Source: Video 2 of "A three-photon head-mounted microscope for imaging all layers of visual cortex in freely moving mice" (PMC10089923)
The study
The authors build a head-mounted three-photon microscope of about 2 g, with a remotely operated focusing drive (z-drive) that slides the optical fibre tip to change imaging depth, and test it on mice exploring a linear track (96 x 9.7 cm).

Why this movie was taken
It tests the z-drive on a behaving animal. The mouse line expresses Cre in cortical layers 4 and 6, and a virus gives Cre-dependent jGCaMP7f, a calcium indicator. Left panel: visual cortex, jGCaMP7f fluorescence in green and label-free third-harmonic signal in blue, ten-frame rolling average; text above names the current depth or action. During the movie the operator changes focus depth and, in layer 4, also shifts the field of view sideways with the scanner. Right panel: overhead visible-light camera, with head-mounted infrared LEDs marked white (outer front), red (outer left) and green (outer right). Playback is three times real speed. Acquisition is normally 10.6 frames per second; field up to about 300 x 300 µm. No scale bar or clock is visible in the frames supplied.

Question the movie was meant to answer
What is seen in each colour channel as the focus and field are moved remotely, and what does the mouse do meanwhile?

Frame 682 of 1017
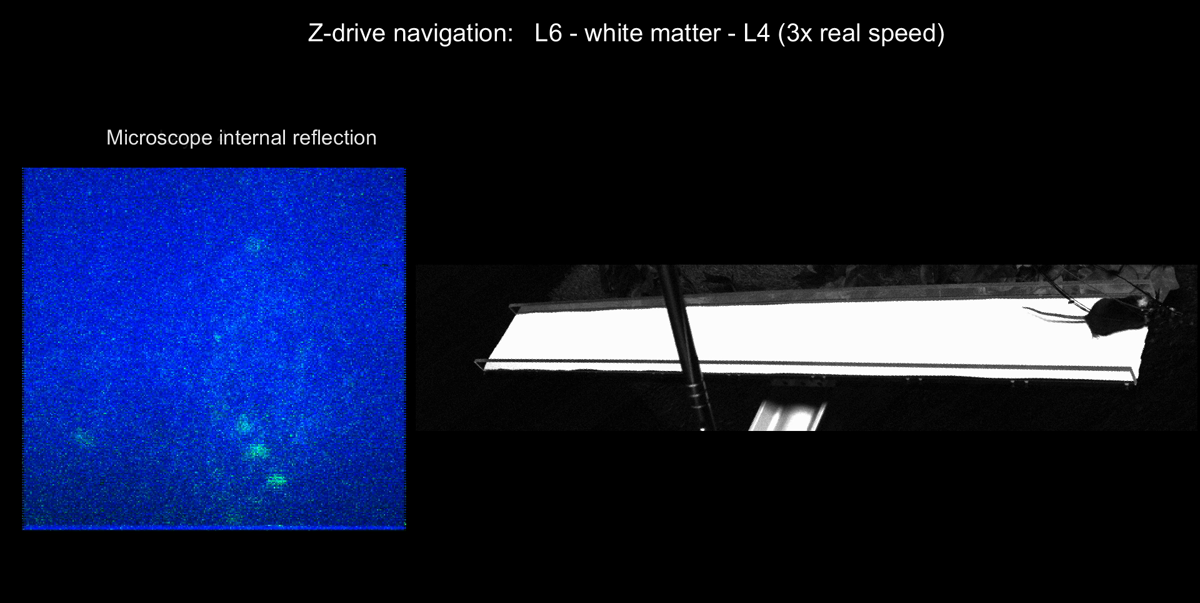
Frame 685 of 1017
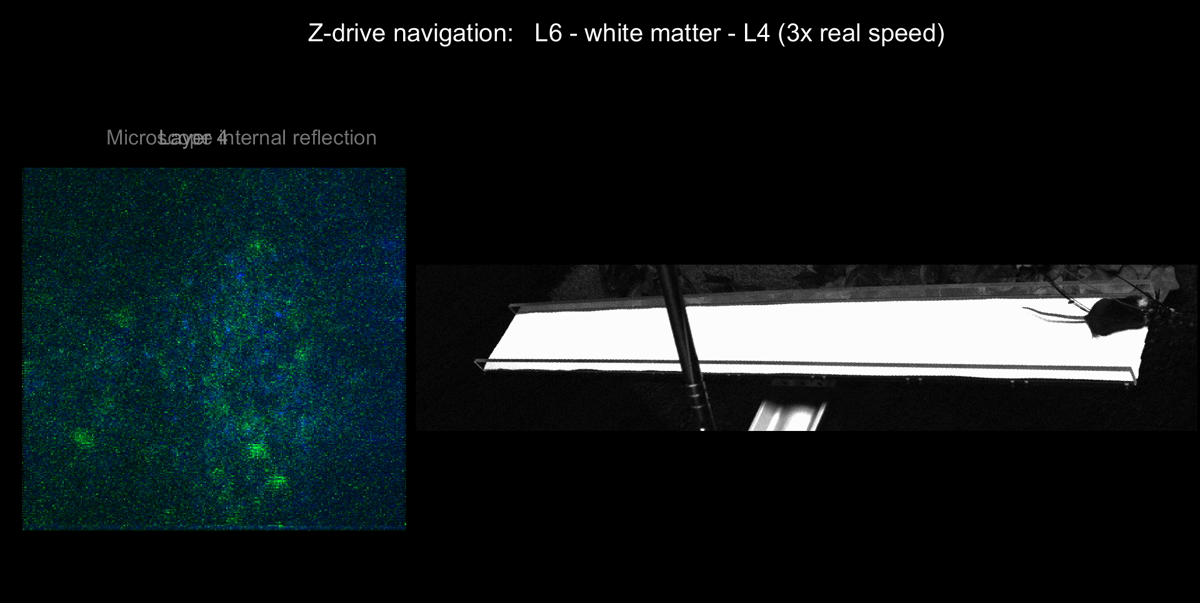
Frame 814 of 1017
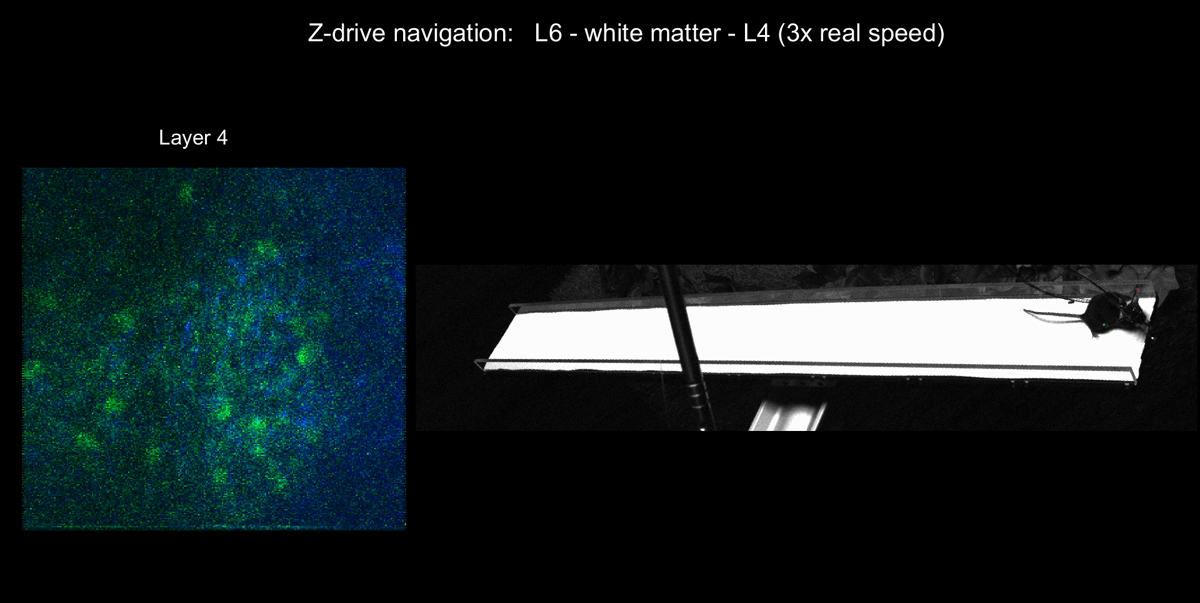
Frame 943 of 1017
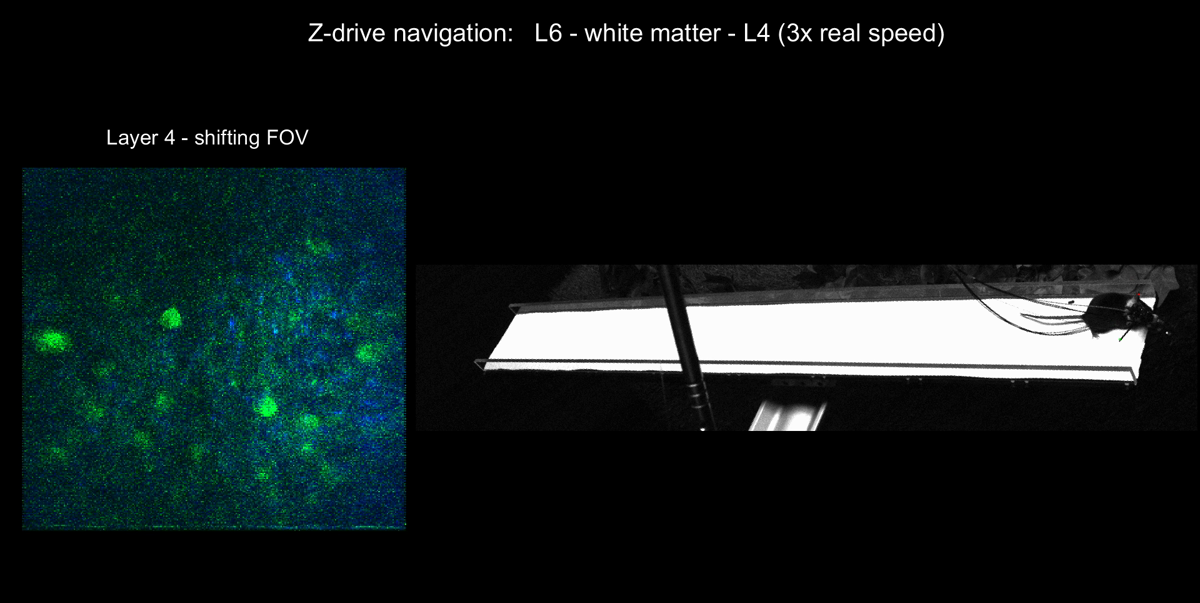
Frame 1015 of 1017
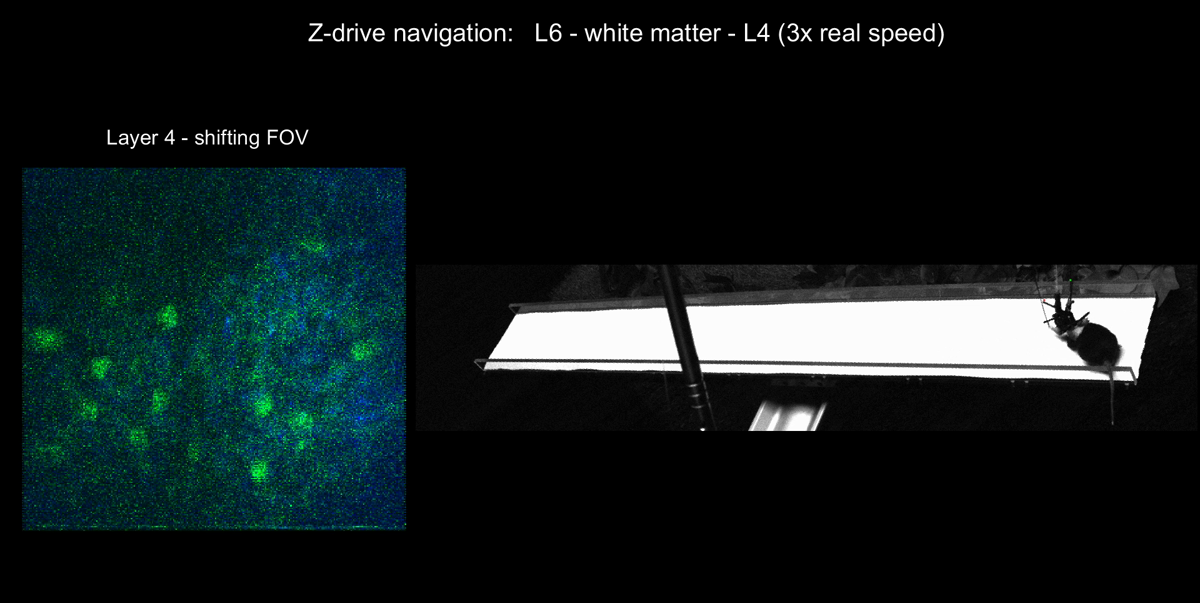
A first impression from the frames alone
One layer 4 neuron stays bright for seconds while its neighbours hold steady, with a thin process-like line beside it at the peak. Frames: the cell is modest at 812, clearer at 841, and by 870 by far the brightest object. Its neighbours and the third-harmonic specks keep their places and brightness. At 870 it looks angular rather than round, and a thin line runs sideways from it that is not evident at 841 or 928. Knowledge: jGCaMP7f should fall within about a second after a single burst, so a plateau of seconds implies repeated firing. Inference: a calcium-filled dendrite may become visible only during strong firing, and the angular outline might indicate a pyramidal or star-pyramidal cell. The mouse is nearly still at the corner during the peak. The line lies along the apparent scan axis, so a line artefact or smear from the rolling average is a serious alternative.

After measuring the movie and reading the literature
An active nerve cell briefly shows a branch
While one nerve cell in a nearly still mouse brightened for several seconds, a thin line attached to its left side also became visible, most likely a dendrite filling with calcium signal.

Limits first: only ten-frame averages exist, so the decisive raw-frame test cannot be run, and this is one event in one cell.

A layer 4 soma left of centre climbs from 95 to 235 grey levels between about frames 835 and 873, and 0 of 6 measured neighbours rises with it. The rolling average spans ten movie frames, so the rise lasts about 3.6 s. A single brief burst does not fit, while a series of events does. Sustained or repeated activity is therefore the best reading, though spikes were not recorded. 'Plateau' is too strong: the trace ramps until the field moves, and 57% of soma pixels are clipped at the top.

A thin line on the soma's left is real. Its contrast goes from 8 to 43, above all 1,980 displaced copies, and it holds through 853-863 and 863-873. Third-harmonic structure is as alike between rest and peak (0.88) as between two rests (0.90), so focus did not bring it in. There is no mirror line to the right. A second, oblique process also brightens but is borderline: 5.2% of displaced centres have a wedge as large. Other apparent stubs are within noise, and I withdraw them; the angular outline says nothing firm about cell type.

The most likely biology is calcium rising in the soma and in one proximal dendrite in the plane. Several measurements do not fit a simple version. The line is absent at 841-845, when the soma is already at 136-154, then appears within a few frames. Correlations on near-independent samples are high (0.89-0.96) but only 2 of 5 rank tests reach significance. After the field shift the line is at 9-10 although the soma is still 181-194; the third-harmonic match drops to 0.42 then, so loss of the plane is likelier than dendritic decay, which is untested. A smear along the scan axis is unlikely, but no neighbour was equally bright at the time, so that control is weak.

One similar star-shaped layer 4 cell appears in Video 4, with a neighbour touching an arm; no clear case stands out among the other bright cells pictured from Videos 3, 4 and 5.

The source paper already plots a layer 4 soma with its own basal dendrite (Fig. 1h-j), shows layer 4 somata with processes (Supplementary Figs 3c, 6a) and plots multi-second transients. The observation is confirmed; repeated activity and a dendrite are supported, cell type is not. What remains new is slight.

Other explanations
1) Scan-line or averaging smear (about 5%). Against: no line on the mirror side (-6, -12) and 0 of 6 neighbours has a left line matched to a rise; but no neighbour was as bright as the target at its peak, so the matched-brightness control is weak. Bright layer 6 cells show no such horizontal line by eye. I no longer use the oblique process as strong evidence, since it is borderline.
2) Focus change (about 3%). Against: THG 0.88 versus 0.90, neighbours not rising.
3) Coincident activity in another cell's process (about 5% for the left line, about 30% for the oblique one, which has a dim gap before the soma and was faintly there before).
4) Out-of-focus glow of the soma (about 2%): would surround it evenly; the 180 deg wedge stands out.
5) For the later loss: leaving the plane or distortion with the shift (THG falls to 0.42; favoured) versus faster decay in dendrites (known in layer 5, PMC6974354). Not separable.

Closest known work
Nearest: PMC10089923 (opened, the source), Fig. 1h-j: layer 4 soma and its basal dendrite active together with the same indicator; differs in anaesthesia and higher-resolution optics. Left as new: only a glimpse of the same thing in one cell of an unrestrained mouse. PMC6974354 (opened, passages): awake V1 layer 5, soma-trunk peak correlation 0.74, soma kinetics slower than dendrite. PMC6971207 (opened, passages): layer 4 Scnn1a somata and dendritic neuropil, no single dendrite tied to a soma. PMC12318034 (abstract only): dendritic transients with a miniature two-photon microscope for freely behaving animals, retrosplenial cortex.

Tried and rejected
Rejected: a single brief burst blurred by averaging; focus change; missing line after the shift from ROI misplacement (small ROI displacements searched). Withdrawn on recheck: extra stubs at 30, 110 and 280 deg, within the wedge noise, so the angular outline is not explained by measured processes. Weak: matched-brightness smear control, because in the 845-873 window the six neighbours reach 108-156 against 208 for the target; after the shift C reaches 202 without a left line (4.7), but the target's own line is then gone too (10). The automatic spikiness score in other movies also responds to touching neighbours and circles, so only pictures were used. Mouse motion was low during the rise and rose only after 945.

